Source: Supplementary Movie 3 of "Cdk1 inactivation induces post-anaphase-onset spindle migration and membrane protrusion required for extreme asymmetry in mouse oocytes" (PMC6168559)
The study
The authors film living mouse oocytes in meiosis I, the first of two divisions in which an oocyte divides unequally into a large oocyte and a small polar body. They ask how the spindle, chromosomes and cell surface behave around anaphase, and how cell-cycle regulators and actin affect this.

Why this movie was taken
It is part of the basic description of the division; no inhibitor treatment is mentioned for it. One whole oocyte, without surrounding somatic cells, is shown in a single panel. Grey is brightfield, showing the entire oocyte and its outline. Green is SiR-Tubulin (microtubules of the spindle); red is H2B-RFP (chromosomes); overlap looks yellow. Fluorescence is a maximum projection of a confocal stack (about 50 µm deep, 3.5 µm steps) merged with brightfield. There are 15 frames, 5 min apart. The printed clock (hh:mm) runs from -00:10 to 01:00; 00:00 is anaphase-onset, defined as the first sign of chromosome pairs separating. No scale is given for the movie.

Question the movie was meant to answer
How do the spindle, the chromosomes and the oocyte outline change over this period, and how are any changes related in time and place?

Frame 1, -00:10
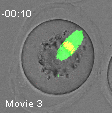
This mouse oocyte is in late metaphase I, ten minutes before its chromosomes begin to separate. Its homologous chromosomes are paired as bivalents, held together by crossovers and by cohesin along their arms. They wait under tension on a barrel-shaped spindle that, in mouse, is organised by acentriolar microtubule-organising centres. From other work, APC/C then triggers destruction of securin and cyclin B1, so separase cleaves arm cohesin and Cdk1 activity falls. One chromosome set goes into a tiny polar body, while the oocyte keeps nearly all the cytoplasm an embryo would need. Such inequality requires an off-centre spindle, which in mouse oocytes is moved largely by actin, and a cortex that deforms and cuts in the right place. The movie asks how these events are coordinated.

Here the H2B-labelled bivalents form a compact band across the middle of the SiR-Tubulin-labelled spindle, with no sign of separation. The spindle already lies off-centre and points roughly along a radius, its outer pole close to the cortex and its inner pole near the cell centre, so much of the asymmetry is in place before anaphase. The projection could hide some tilt or a gap at the cortex. The oocyte is still nearly round inside its zona pellucida, with no bulge or furrow, so the surface shows no visible response to the nearby spindle.

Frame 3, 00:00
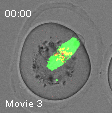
The oocyte has entered anaphase I, and its surface changes shape in the same interval. Five minutes ago the H2B-labelled plate was only slightly looser; now it has split into two ragged sets still close to the spindle midzone, as expected once separase has cut arm cohesin and homologues can part. The spindle lengthens modestly, with its outer pole against the cortex.

Around that pole the round cell flattens on both flanks into a blunt taper, and a faint, thin-walled dome protrudes beyond the cortex, probably an early membrane bulge. The cell body has also moved back from the zona on this side, carrying its granules with it, so the perivitelline space widens there.

Both events could follow from falling Cdk1 activity, which in other cells releases actomyosin contractility. Chromatin or spindle signals probably localise the cortical response. Direct pushing by the pole is another possibility, and five-minute sampling cannot order these events. No furrow has formed.

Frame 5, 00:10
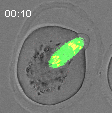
The oocyte is pulling its homologues apart while its spindle starts to slide outward and the cortex over the outer pole becomes a true polar-body bulge. The gap between the two H2B-labelled sets roughly triples and they now lie near opposite poles, yet the spindle is no more than a few percent longer. Anaphase A, chromosome movement toward the poles, therefore dominates so far, probably through kinetochore-fibre shortening.

In the first five minutes the dome barely changes, and the spindle stays put while cell body and granules shift away from it. In the last five minutes both poles move outward by about a tenth of the spindle's length as the granules still drift back, and in that same interval the dome swells sharply. The flanks pinch in at its base, and the outer pole appears to enter it.

Since the spindle scarcely elongates, whole-spindle movement rather than elongation carries the pole outward. In other work this post-anaphase migration is held to induce the protrusion [PMC7341875], and its coincidence with the swelling fits. The dome also extends beyond the pole, so pressure from a contractile cortex may help inflate it. The movie labels neither force. No cleavage furrow crosses the midzone.

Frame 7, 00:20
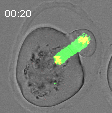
The oocyte now carries one chromosome set out into the polar-body bulge and begins to close a neck behind it. Most of the outward movement happens in the first five minutes: the whole spindle slides along its axis with almost no net elongation, while cell body and granules drift slightly the other way. The outer H2B-labelled set travels far; the inner set hardly moves, and the inner pole closes in on it. Both sets reach the poles, so anaphase A still dominates, but transport of the whole spindle delivers the outer set. Cortical squeezing with cytoplasmic flow or an actin push could drive this.

The bulge then balloons, and its base, first notched on one flank, becomes indented on both, probably by an actomyosin ring. The neck crosses just outward of the spindle middle. The spindle has narrowed to a rod, losing roughly a third of its width along the middle. A thin dark line across the rod is brightfield contrast, so it says nothing about tubulin density in the midzone. Midzone signals could guide the furrow, but the spindle itself is not yet pinched.

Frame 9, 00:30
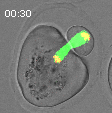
The oocyte is now in cytokinesis: the furrow closes the polar-body neck around the anaphase spindle. The membrane notches deepen and the polar body rounds up mainly in the first five minutes, but the SiR-Tubulin waist narrows steadily through both, losing about a third of its width and leaving an hourglass. Pole-to-pole length hardly changes and the H2B-labelled sets move only slightly farther apart, so the waist probably reflects ring constriction rather than stretching. A continuous microtubule bundle still bridges the cells, so abscission is not shown.

The neck, earlier just outward of the spindle middle, now lies close to it, consistent with midzone signals guiding the ring, although the ring could also gather the microtubules. The bright line across the waist is brightfield contrast from the membranes of oocyte and polar body meeting at the furrow.

The oocyte's shoulders swell outward beside the neck, making it heart-shaped, probably as contraction draws the neck inward and redistributes cytoplasm.

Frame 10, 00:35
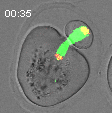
The oocyte is in late cytokinesis: the furrow goes on tightening while the two cells reposition around it. The SiR-Tubulin waist loses about another sixth of its width, much as before, yet the H2B-labelled sets are hardly farther apart, so ring closure continues as spindle elongation comes to a halt.

The neck moves outward with the polar body, which also shifts sideways, and the spindle bends more visibly at the neck. Granules and inner pole drift a little the same way, reversing the earlier cytoplasmic movement. The cleft becomes shallower as oocyte cortex rises toward the neck, probably because tension in the cortex outside the ring is easing and cytoplasm flows back.

The inner pole also starts to lose its microtubules. SiR-Tubulin covered nearly all of the inner chromosome set five minutes ago and now covers about half of it, while the outer set stays covered. This suggests early disassembly on the oocyte side, though display thresholds could exaggerate it.

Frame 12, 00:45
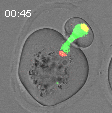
The oocyte keeps closing the polar-body neck, reducing the anaphase spindle to a thin microtubule bridge. The waist narrows in both five-minute steps and loses nearly a third of its width overall, probably as the contractile ring compacts midzone bundles toward a midbody. SiR-Tubulin still spans the neck, so abscission has not been shown.

The H2B-labelled sets now draw slightly closer together, mainly because the inner set moves toward the neck, largely carried along with the granules. Anaphase elongation is therefore over. The inner half-spindle loses about a third of its SiR-Tubulin area, most of it in the first five minutes, as it shortens and frays, and it scarcely overlaps its chromosomes. The polar-body half loses far less, stays broad and covers its set. This extends the microtubule loss at the inner pole, perhaps preparing to build the meiosis II spindle near the cortex.

The oocyte's shoulders subside and the heart shape softens, as expected if cortical tension is relaxing outside the ring.

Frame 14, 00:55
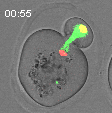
The oocyte keeps dismantling the microtubules on its own side of the bridge, while ring closure makes no clear further progress. The inner half-spindle loses about 30% of its SiR-Tubulin area at a fairly even rate; it is already patchy halfway through, and by 00:55 only a few strands reach the inner H2B-labelled set. The polar-body half remains dense around its chromosomes, losing only about a tenth, though its edges fray. This extends the earlier asymmetry, probably through local depolymerisation, although thresholding may exaggerate the gaps.

The outer chromosome set draws off the polar-body cortex over the interval and the inner set edges toward the neck, so the sets again come slightly closer, now with both contributing, probably as the spindle shortens.

The neck's bundle stays about as thick and unbroken, so abscission is still not shown. One cleft now seems to stand farther from it, suggesting slight furrow relaxation, but a nearby vesicle also fades, so a focus change could explain this.

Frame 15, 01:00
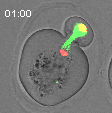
The oocyte continues to lose microtubules from its own half of the anaphase spindle, while the polar body keeps its half. Gaps in SiR-Tubulin now spread from the inner H2B-labelled set toward the neck, leaving only sparse strands at the chromosomes, probably through local depolymerisation. The polar-body half is dense and compact again with a smooth edge, so the fraying I noted at 00:55 was not the start of its disassembly.

The chromosome sets stay about equally far apart, and their small shifts largely follow movement of the whole cell, so spindle shortening has nearly paused.

On one flank, oocyte cortex arches up beside the neck and its membrane still reaches close to the bundle, giving no support for general furrow relaxation. The bundle remains continuous, so the movie ends before visible abscission. From other work, the retained chromosomes next assemble a meiosis II spindle; none has formed here.

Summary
The mouse oocyte gives away one chromosome set with little cytoplasm by combining an off-centre spindle, a second outward slide of that spindle and a locally deforming cortex. At -00:10 the bivalents sit on a radially pointing spindle in a round cell. By 00:00 the homologues begin to part, as expected after separase activation, while the spindle lengthens by about a tenth, the cortex around the outer pole tapers and a small dome appears. By 00:10 the sets near the poles with almost no further elongation, so anaphase A dominates. Between 00:05 and 00:20 the whole spindle slides outward while the cytoplasm drifts back; the dome swells as this begins, and one set is carried into the bulge as a neck forms. By 00:30 the furrow pinches the midzone and the oocyte is heart-shaped. Constriction continues without a pause, leaving a thin microtubule bridge by 00:45 as the oocyte rounds again. By 01:00 the oocyte's half-spindle is sparse, the polar-body half is dense, and the bridge remains. Actomyosin and other actin forces probably drive the movements and shape changes, but actin was not imaged.

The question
The movie answers this clearly for the sequence and location of changes in this one oocyte, but only partly for how they are coupled. Chromosome separation and cortical deformation begin within the same five-minute interval (00:00), and the bulge forms over the outer pole. The bulge swells in the interval when the spindle starts to slide (00:05 to 00:10), before most of the outer half-spindle has entered it, and further sliding delivers the outer set (00:10 to 00:20). This fits other work in which post-anaphase spindle migration induces the protrusion [PMC7341875], but does not prove it. The furrow closes near the midzone (00:20 to 00:45), while the oocyte outline deforms most around 00:30 and then relaxes. Five-minute sampling cannot order the earliest events. Without actin or Cdk1 labels or perturbation, the movie cannot show what triggers or moves what, and it ends before abscission.

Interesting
1. The oocyte loses microtubules from its own half-spindle (from about 00:35 to 01:00) while the polar body keeps most of its half. Oocyte cytoplasm might promote depolymerisation, or the small polar body might retain stabilisers. I am fairly confident of it here, though thresholding may exaggerate it. An untreated sister oocyte (Supplementary Movie 7) keeps a much denser inner half at a similar stage, so the degree varies. Raw-intensity slices in more oocytes, tubulin photoactivation and oocytes forced to divide symmetrically would test it.

2. The chromosome sets draw about 15% closer after 00:35, at first because the inner set moves toward the neck, partly carried by cytoplasm, and later also because the outer set leaves the polar-body cortex. This could keep the retained chromosomes near the cortex for meiosis II. I am moderately confident, since tilt could shorten projected distance. Three-dimensional tracking, plus cutting the bridge, would show whether microtubules pull the sets.

3. A thin-walled, apparently granule-free dome extends beyond the spindle pole from 00:00, before the pole enters it, as a pressure-driven bleb would; the sister oocyte in Supplementary Movie 7 shows one too. I am confident of the dome but unsure of the mechanism. Faster imaging of membrane, F-actin and myosin, with local myosin inhibition or laser puncture, would separate cytoplasmic pressure from spindle pushing.

